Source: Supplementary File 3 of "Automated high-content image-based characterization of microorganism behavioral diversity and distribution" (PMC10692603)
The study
The authors mix three soil microbes in water, place them in a microchamber with a potassium gradient, and use automated detection and tracking to measure the shape and motion of each species.

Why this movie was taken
It is raw input for that analysis. The suspension contains zoospores of the plant pathogen Phytophthora parasitica (over 10 µm), the ciliate Vorticella microstoma (over 30 µm; it has free-swimming and sessile stalked forms) and the bacterium Enterobacter aerogenes (about 2 µm). KCl (0.5 µl, 500 mM) was added at a lateral inlet and spread by passive diffusion; filming began 5 min later. The paper places the KCl source at the upper side of the images. Single-panel bright-field, 10x, no fluorescent markers. 143 frames; printed clock 0.00 to 9.94 s (stated interval 0.0735 s). Scale bar 100 µm.

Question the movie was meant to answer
How is each of the three organisms distributed, and how does each move, in relation to the potassium source and to the other organisms?

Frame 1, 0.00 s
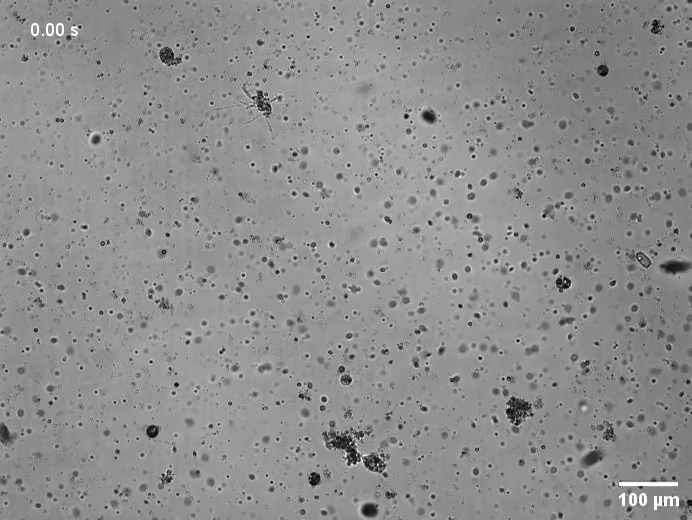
Three soil microbes with very different ways of moving share a thin layer of water, where potassium is probably still diffusing from the upper inlet. The numerous rounded bodies about 10 µm across are best read as Phytophthora zoospores, perhaps including encysted ones. A zoospore lacks a cell wall and swims with two flagella, steering by chemical and ionic cues toward plant roots. In other work a potassium gradient drives P. parasitica zoospores away and then makes them aggregate (PMC7409359). The few dark ovals of 25 to 50 µm are probably Vorticella, a ciliate that swims by ciliary beating or sits on a contractile stalk and filters bacteria. The elongated, smeared ones at the right may be swimming fast or out of focus. Enterobacter, near the resolution limit, probably accounts for the finest specks and perhaps some of the granular clumps, though those could also hold debris or cysts.

The experiment asks whether each species redistributes or moves differently along the gradient, or near the others. Five minutes in, the zoospore-sized bodies are already uneven: the fifth of the field nearest the source holds about half as many as each of the three farthest fifths, and those there are mostly the smaller ones. Potassium itself is unseen, and one frame cannot separate swimmers from drifting or settled cells, or repulsion from uneven loading.

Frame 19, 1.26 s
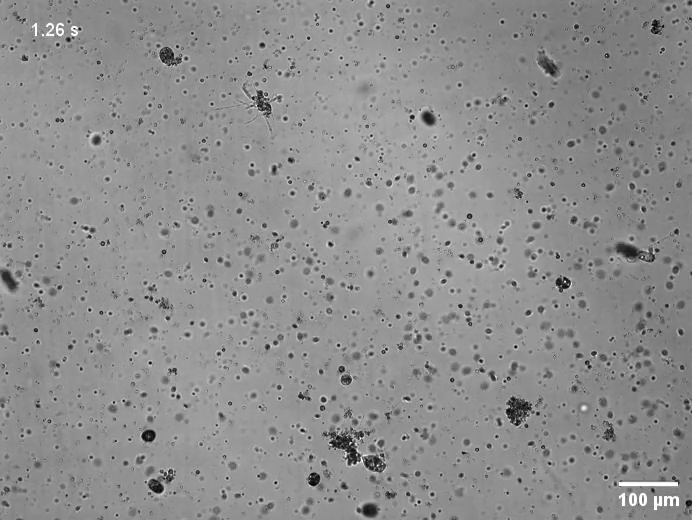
The zoospores swim in straight runs at about 130 µm/s, but almost only in the part of the field away from the potassium. A band along the source side, about 160 µm deep at one end and nearly 400 µm at the other, holds hardly any swimmers, although small immobile bodies are as common there as elsewhere. That suggests motile cells left or stopped before filming, as negative chemotaxis would predict, but nothing here shows potassium as the cause. Elsewhere neighbouring swimmers head in different directions while clumps stay fixed, which favours flagellar swimming over bulk flow.

The ciliates, probably Vorticella, switch between darting and staying put. One near the left edge heads away from the source at 350-400 µm/s and leaves within half a second; another leaves obliquely at about 550 µm/s. Near the upper right, a rounded cell holds its place until about 0.84 s, then tips from an end-on to an elongated profile and darts sideways and toward the source, so redirected ciliary thrust starts the run. Another swimmer arrives beside a granular clump and lingers there, turning. It could be feeding on bacteria, but no uptake is visible. A fourth re-enters at the right, slows and overlaps a translucent oval cell. No ciliate shift along the gradient is clear in 1.26 s.

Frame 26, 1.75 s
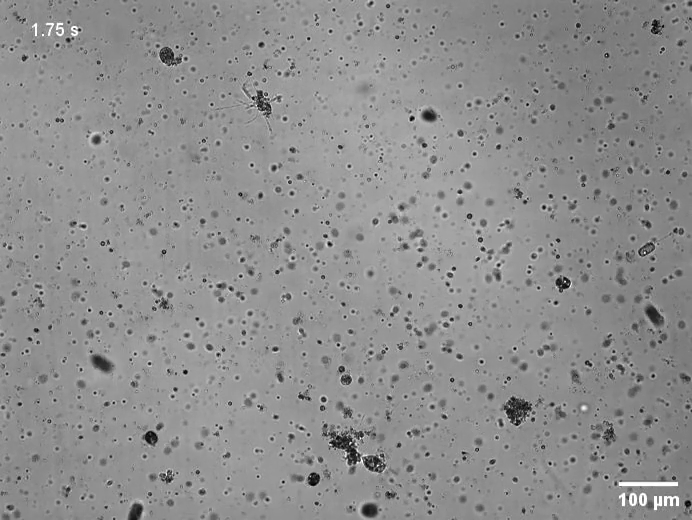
The free-swimming ciliates keep alternating fast runs with slow turns, each on its own schedule. One leaves the field on the potassium side at about 490 µm/s, while another that entered at the left edge runs obliquely away from that side at about 440 µm/s. The third, after overlapping the translucent oval body, swings around and speeds off away from the source at about 400 µm/s. The oval then swivels by roughly a quarter turn and shifts only some 20 µm, perhaps pushed by contact or by the swimmer's ciliary flow, or turning by its own cilia.

The cell beside the small lower-left clump turns, then departs at 160-200 µm/s. These barrel-shaped fast swimmers look like Vorticella telotrochs, dispersal cells driven by a posterior ciliary girdle; in other work they swim at 0.2-1 mm/s (PMC13731103). The same work describes V. microstoma telotrochs with an open mouth, so such a pause could be feeding or surface-probing.

With exits both toward and away from potassium, these few tracks show no shared response. The zoospore-sized cells continue to reshuffle among fixed neighbours without an evident collective shift.

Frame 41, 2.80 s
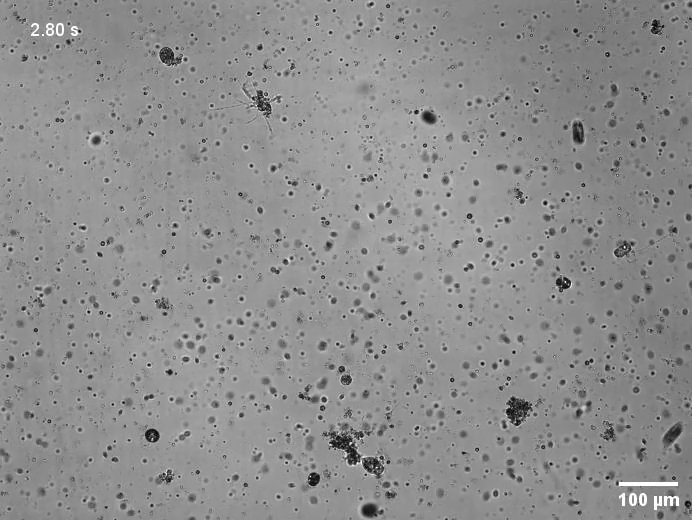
The free swimmers stay in uninterrupted run mode. The cell that entered at the left holds about 440 µm/s on an oblique course, passes a rounded body without slowing, and leaves on the side opposite the potassium. A newcomer enters from the potassium side by 2.24 s and swims almost straight away from it at 310-480 µm/s. Another exits obliquely at the right, and one more enters there, also heading away, just before 2.80 s. These runs all lead away from the source, but with so few cells and no turn triggered along the way, they do not establish repulsion.

The translucent oval moves about 40 µm in a second, past a faint, ring-like body about 20 µm across. A fine thread runs from a small dark speck toward that ring and does not move with the oval, so the oval is not tethered by it and is probably a slowly swimming ciliate. The thread and ring could be an abandoned stalk or an empty cyst wall. In other work newly released V. microstoma telotrochs that do not yet swim lie beside the empty wall they came from (PMC13731103), but no release is seen here, so this origin is a guess.

The zoospore-sized cells keep reshuffling without collective drift.

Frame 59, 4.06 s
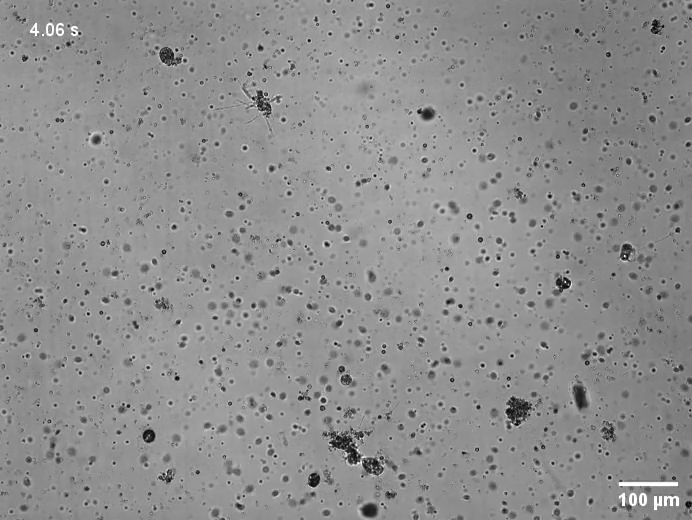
The tracked telotroch-like swimmer crosses most of the field in one unbroken run at about 365 µm/s, still heading away from the potassium side, and passes a stationary granular cell at 3.64 s without slowing or turning. Its long axis rocks from side to side and its path sways by roughly 15 µm, repeating about every 0.6-0.7 s. This suggests a helical course, in which the ciliary girdle rolls the body as it drives it forward; rolling averages out small steering asymmetries and keeps a run straight. The steady pace gives no sign of a potassium-triggered turn. A second swimmer also leaves on the far side, at about 450 µm/s.

The stationary granular cell lies at the centre of a slow water circulation: small particles around it drift along curved paths, approaching on one side and leaving on the other, commonly at 5-20 µm/s. Such a vortex needs a steady driver, so this is probably the feeding current of a sessile Vorticella, although its cilia are not resolved.

The translucent oval swings by some 10-15 µm and rotates beside the faint ring. The zoospores keep exchanging places around settled neighbours, and the band facing the source stays nearly empty of swimmers without visibly advancing or refilling.

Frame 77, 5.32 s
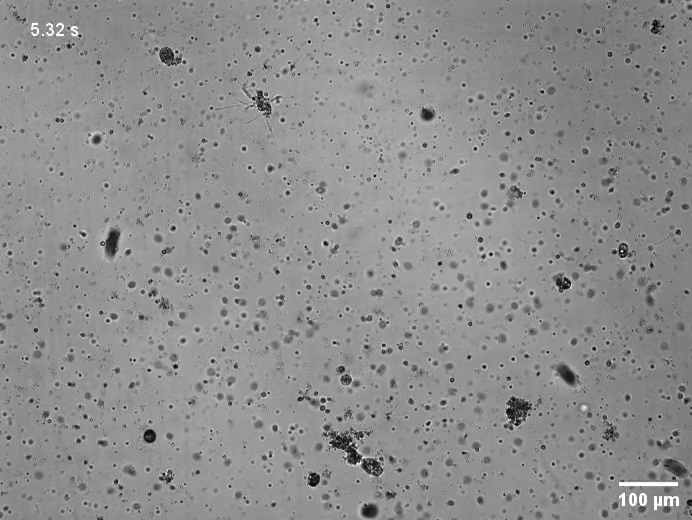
The ciliates now run toward the potassium side, which weakens the hint of repulsion in earlier runs. The tracked swimmer leaves on the far side shortly after 4.48 s, still at about 375 µm/s. Another enters from that side and climbs toward the source in a nearly straight run at about 505 µm/s. By 4.90 s a third appears near where the first left and also heads up the presumed gradient at 400-515 µm/s, veering obliquely. It could be the same cell after turning out of view. Ciliary drive thus seems equally vigorous in either direction.

The translucent oval shrinks from a 30 µm barrel to a rounded profile while staying beside the faint ring. It probably pivots end-on, although body contraction is possible.

Zoospores keep reshuffling, but only on the far side of an oblique margin: the first climbing ciliate swims on into a zone where almost no zoospores move. Immobile small bodies are as common in that zone as outside it, so uneven loading of settled cells or poor focus does not explain the gap. Zoospores may have been repelled before filming or immobilised there; the movie cannot tell which.

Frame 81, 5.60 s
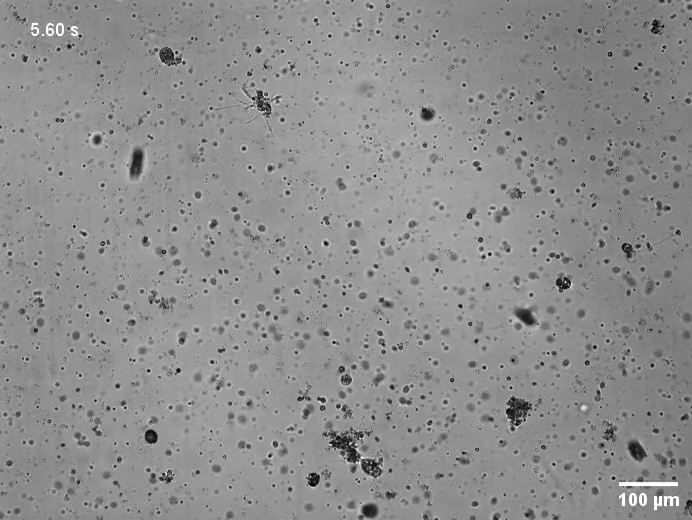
A third telotroch-like ciliate, just inside the field at the far right corner, turns by slowing and reorienting, then resumes its run. It comes in sideways at about 370 µm/s, slows to roughly 200 µm/s as its elongated body shortens to a rounded profile, then lengthens along a new axis and climbs obliquely toward the potassium side at about 280 µm/s. The rounding is probably the cell tipping partly end-on, with its ciliary thrust directed out of the plane, rather than a true contraction.

The other two swimmers keep pace: the left one at about 510 µm/s, nearly straight up the presumed gradient, the other at 390-460 µm/s. The latter swings its body and course sideways by some 20-25° in the last step, either a steering turn or one phase of a helical path. All three now head toward the source, but so few tracks do not show attraction.

The translucent oval pivots within about 10 µm beside the faint ring. The zoospore-sized cells show no new collective shift.

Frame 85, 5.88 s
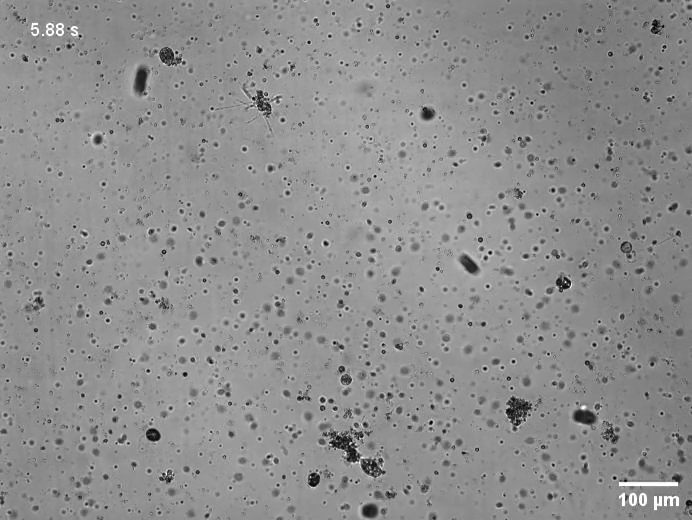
The third ciliate steers continuously while swimming fast, showing that these cells can turn without the slowing and tipping it showed earlier. It regains 410-420 µm/s and passes along the edge of a small granular clump. Its body axis and course swing together by about 45° in some 0.2 s, from climbing toward the potassium side to almost parallel with the field's far edge, and it eases to about 330 µm/s. Uneven beating around the ciliary girdle could produce this arc, and contact with the clump may contribute, although the clump does not move. The three swimmers no longer share a heading.

The middle ciliate's course swings back toward the source at 440-480 µm/s, so its earlier sideways veer was probably a phase of a helical path. The left one holds about 500 µm/s, nearly straight.

The translucent oval turns into a clear ring-shaped profile without leaving its place, consistent with pivoting or a change in depth. The zoospore-sized cells keep reshuffling without collective drift.

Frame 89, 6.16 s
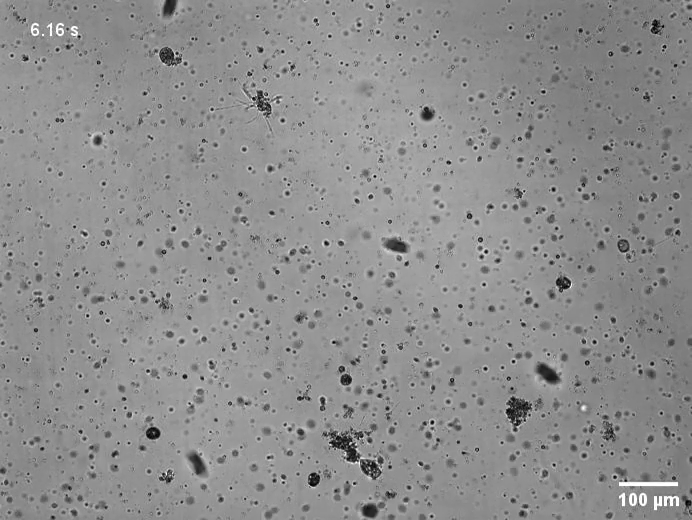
The two turning ciliates appear to be spiralling along curved paths rather than making single steering decisions. The middle one swings from an oblique climb to nearly parallel with the field's far edge while holding about 420-530 µm/s, and its body axis is already tilting back toward the source at the end. The third slows to roughly 250 µm/s and shortens as its axis swings toward the potassium side, accelerates to 400-440 µm/s, then starts swinging sideways again. Such alternation over about half a second fits a wide helix, with ciliary thrust slightly off the body axis, and makes contact with the clump a less likely cause of the third cell's earlier arc.

The left swimmer skims a granular body without deflecting and is leaving on the potassium side at about 500 µm/s. A fourth enters from the opposite side at 6.02 s, also heading toward the source at about 530 µm/s; attraction remains unproven.

The translucent oval only pivots in place, and the zoospore-sized cells show no net shift.

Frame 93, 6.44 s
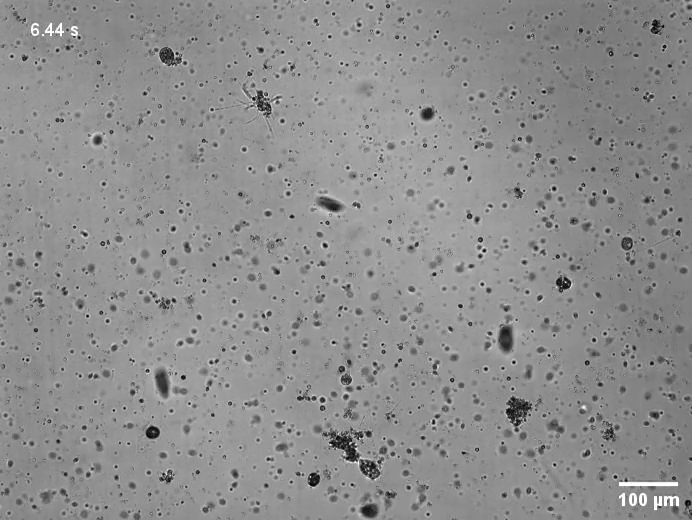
The repeated, reversible swings in heading now make helical swimming the best explanation for the ciliates' weaving. The third cell's axis goes nearly parallel to the field's far edge at about 6.30 s, then whips through roughly 80° in 0.14 s to point straight at the potassium side. It loses little speed (about 425, then 320-370 µm/s), so the ciliary girdle keeps driving while the body precesses. Its sideways phases return roughly every 0.4 s, favouring a wide helix over separate turns. The middle cell steepens by about 25°, then flattens again at 450-500 µm/s, a narrower version of the same rhythm.

The fourth cell is fastest, averaging about 550 µm/s; its path bends gently toward the source as it passes a stationary round cell, which does not move. The left swimmer has exited on the potassium side. Shared headings remain too few to show attraction.

The translucent oval shifts only about 8 µm, and the zoospore-sized cells show no net drift.

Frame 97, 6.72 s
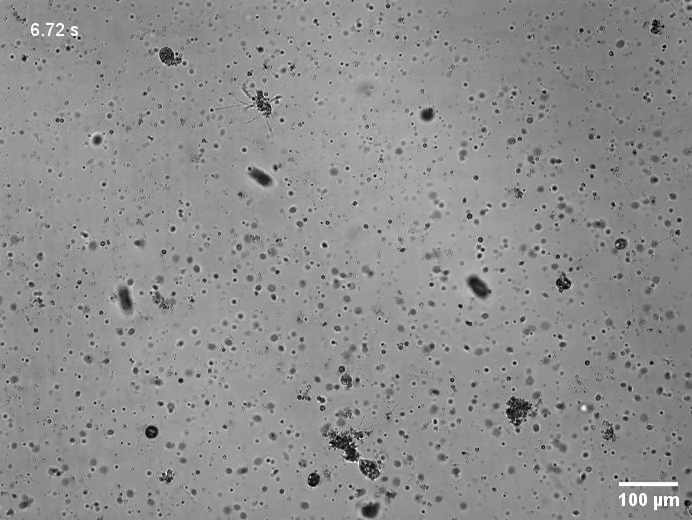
All three ciliates keep weaving without losing drive, so the pointing of the third straight at the potassium side at 6.44 s was a passing phase rather than a locked-on response. Its axis tips sideways again by about 40°, and its course bends from straight toward the source to roughly 45° oblique at 290-420 µm/s. This return fits the roughly 0.4 s rhythm, and its heading keeps swinging about an oblique mean course, as expected for a body precessing around a tilted helical axis. The middle cell steepens in step with its tilting body, at 435-500 µm/s. The fourth, still fastest at about 555 µm/s, veers about 20° and swings back, probably a tighter helix. Differences in ciliary thrust asymmetry could set these widths; depth is unseen.

The translucent oval shifts about 15 µm. The zoospore-sized cells keep reshuffling around settled neighbours without net drift.

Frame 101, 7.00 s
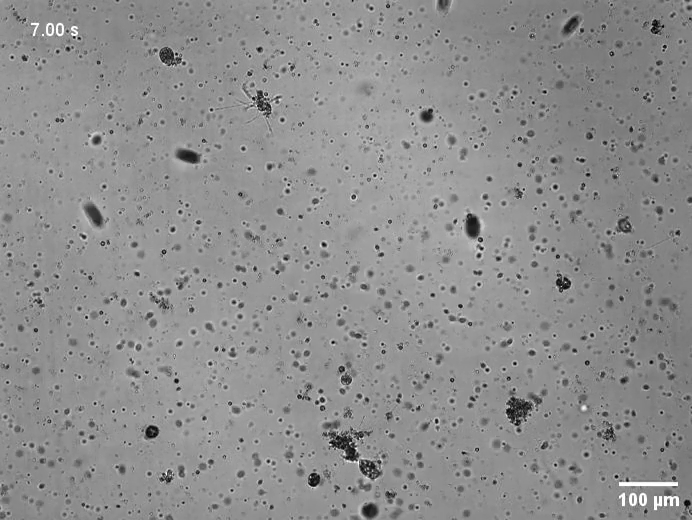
The three weaving ciliates keep their helical rhythm. The third cell's axis swings from about 40° oblique, through straight toward the potassium side, slightly past it and partway back. It slows from 415-490 to about 255 µm/s as its profile shortens, so some thrust probably points out of plane. The middle cell's course flattens at 415-495 µm/s, while the fourth holds about 555 µm/s but veers roughly 25° sideways, so its helix may be wider than I thought.

A new swimmer enters from the potassium side and runs obliquely away at about 500 µm/s; another appears at that edge in the last frame. They could be earlier leavers coming back, and such traffic argues against strong trapping near the source.

The translucent oval travels about 35 µm toward the source in 0.28 s, leaving the faint ring and fixed thread behind. That short run at over 100 µm/s shows it is free, and probably driven by its own cilia. The zoospore-sized cells show no net drift.

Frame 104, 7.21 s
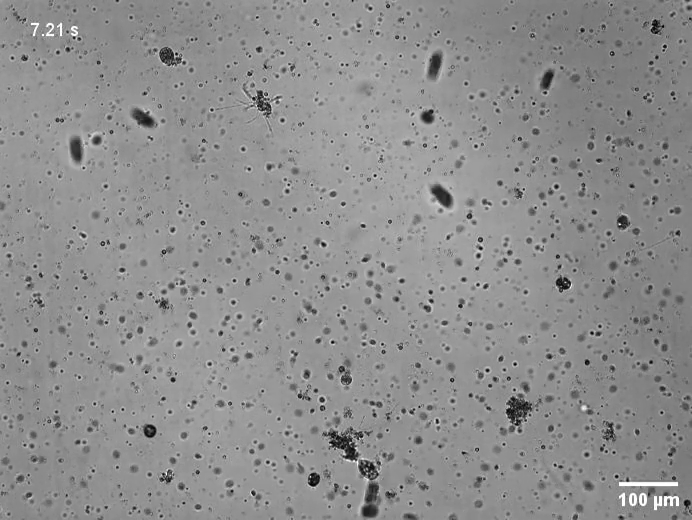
The ciliates swim up and down the presumed potassium gradient with equal vigour, so direction still shows no clear link to drive. Two run away from the source: the one that was just appearing at that edge at about 560 µm/s, the other at 450-515 µm/s, its course straightening. Three still climb. The third moves at about 255-275 µm/s while its axis swings to roughly 45° oblique, then resumes about 425 µm/s; the middle one steepens at 440-500 µm/s; the fourth reverses its sideways veer to point almost straight at the source, at about 555 µm/s. These fit further phases of their helices.

Another swimmer apparently enters at the far edge, overlaps a rounded cell, and emerges beyond it heading toward the source. The rounded cell stays put, so the two probably passed at different depths.

The translucent oval stops advancing and turns from a ring to a compact profile, probably by pivoting. The zoospore-sized cells show no collective drift.

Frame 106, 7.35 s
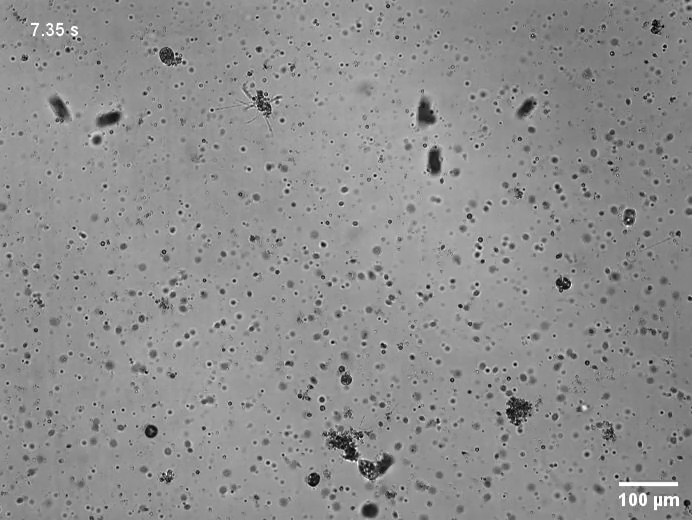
The ciliates' headings keep swinging while ciliary drive persists, so direction relative to potassium again looks like a passing phase of helical swimming. The third cell swings from about 45° oblique to point straight at the source at 420-445 µm/s. The middle cell rotates the other way by some 60°, from climbing to slightly away from the source, at 420-445 µm/s. Its last step goes beyond the sideways phases of its earlier weave, just as it reaches a stationary round body. Both turns take 0.14 s, and their opposite directions argue against a shared gradient response.

One cell running away from the source, still at about 585 µm/s, now overlaps another stationary round body and nearly faces the third cell, with no avoidance visible yet. The other descending cell tilts more oblique. The newest arrival skirts a granular oval and veers about 45°; contact could deflect it, but so could its own helix, and the oval does not move.

The translucent oval creeps about 15 µm sideways and toward the source while lengthening in profile, probably by pivoting. The zoospore-sized cells show no net drift.

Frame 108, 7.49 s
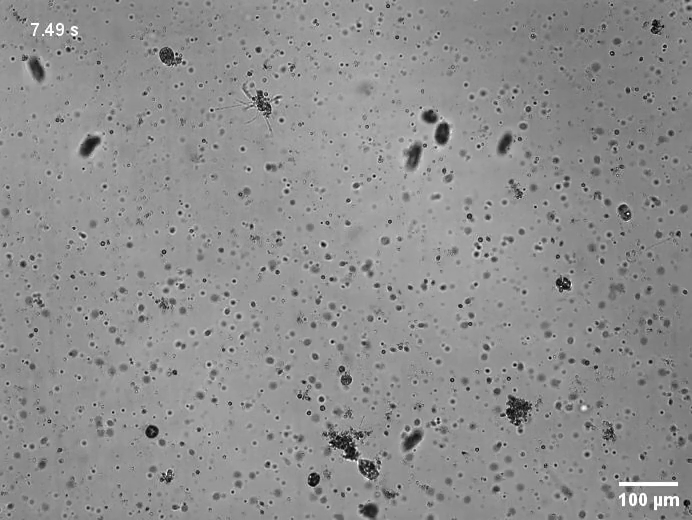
Two ciliates meet head-on and pass flank to flank without backing up or darting aside. At 7.42 s their centres are only about 35 µm apart. The descending cell keeps up a run at roughly 460-630 µm/s, and veers some 25° sideways. The third cell, still heading toward the potassium side, falls from about 400 to 300 µm/s as its profile shortens. A close-range hydrodynamic push could contribute, but it showed the same slowing and foreshortening when alone, so out-of-plane thrust in its helix is sufficient.

The middle ciliate keeps turning past sideways and now runs steeply away from the source at 410-440 µm/s. That is a larger course change than its earlier weaving, so "a passing phase" may be wrong for this cell. It arcs across the stationary round body as it turns. Since its swing first exceeded its usual range on reaching that body, touching it or being steered by its flow may have helped turn the cell. The fourth keeps climbing at about 555 µm/s, and the newest arrival clears the unmoved granular oval at 420-450 µm/s. With cells turning both ways, no shared potassium response appears. The zoospore-sized cells show no net drift.

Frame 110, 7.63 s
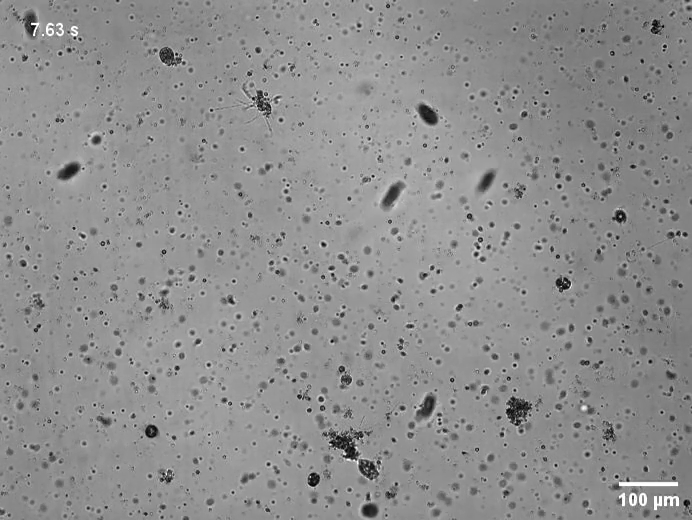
The middle ciliate sustains its new course, so its turn now looks like a real change of direction rather than one swing of its weave. It slips clear of the round body it crossed and keeps going away from the potassium side at about 385-395 µm/s, its axis tilting sideways again by some 20-25° as the weave resumes around the new course.

The descending cell that passed the third one holds 510-585 µm/s, so the close pass did not trigger a stop or reversal. The other descending cell, the one that entered obliquely from the potassium side, speeds up to 470-560 µm/s and now runs nearly parallel with it.

The third cell climbs more slowly, at 250-350 µm/s, tips about 40° sideways and comes to overlap the round body ahead of it. Contact could steer it, but its helical rhythm would do the same, and the overlap hides whether the body moved. The fourth is leaving on the potassium side at about 560 µm/s while the newest arrival steepens toward the source, so traffic remains two-way. The translucent oval pivots to a ring-shaped profile within about 10 µm, and the zoospore-sized cells show no net drift.

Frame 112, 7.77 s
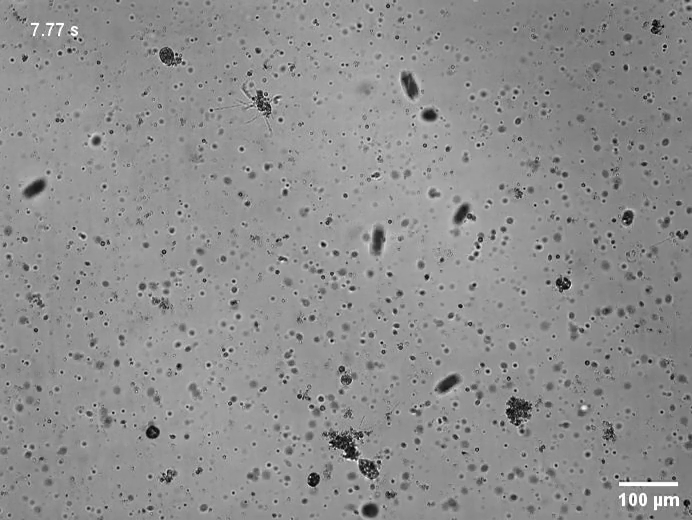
The third ciliate separates cleanly from the round body it overlapped. The body keeps its place, so a strong collision is unlikely and the two probably passed at different depths or barely brushed. The cell's 40° sideways tip relaxes to about 20° and it speeds up from 250-350 to 410-440 µm/s toward the potassium side. Its usual helical rhythm explains this better than steering by contact.

The middle cell stays on its new course away from the source for another 0.14 s at 430-505 µm/s. It swings to its sideways phase without climbing again, strengthening the case for a lasting change of direction. The oblique descending cell eases from about 570 to 430 µm/s beside an unmoved small round body, and the faster one straightens to run almost directly away from the source at 565-600 µm/s. The newest arrival does the opposite: its axis swings about 25° sideways at 380-420 µm/s, so it no longer steepens toward potassium. The fourth has left on that side. Headings still diverge.

The translucent oval shifts about 14 µm sideways. The zoospore-sized cells show no net drift.

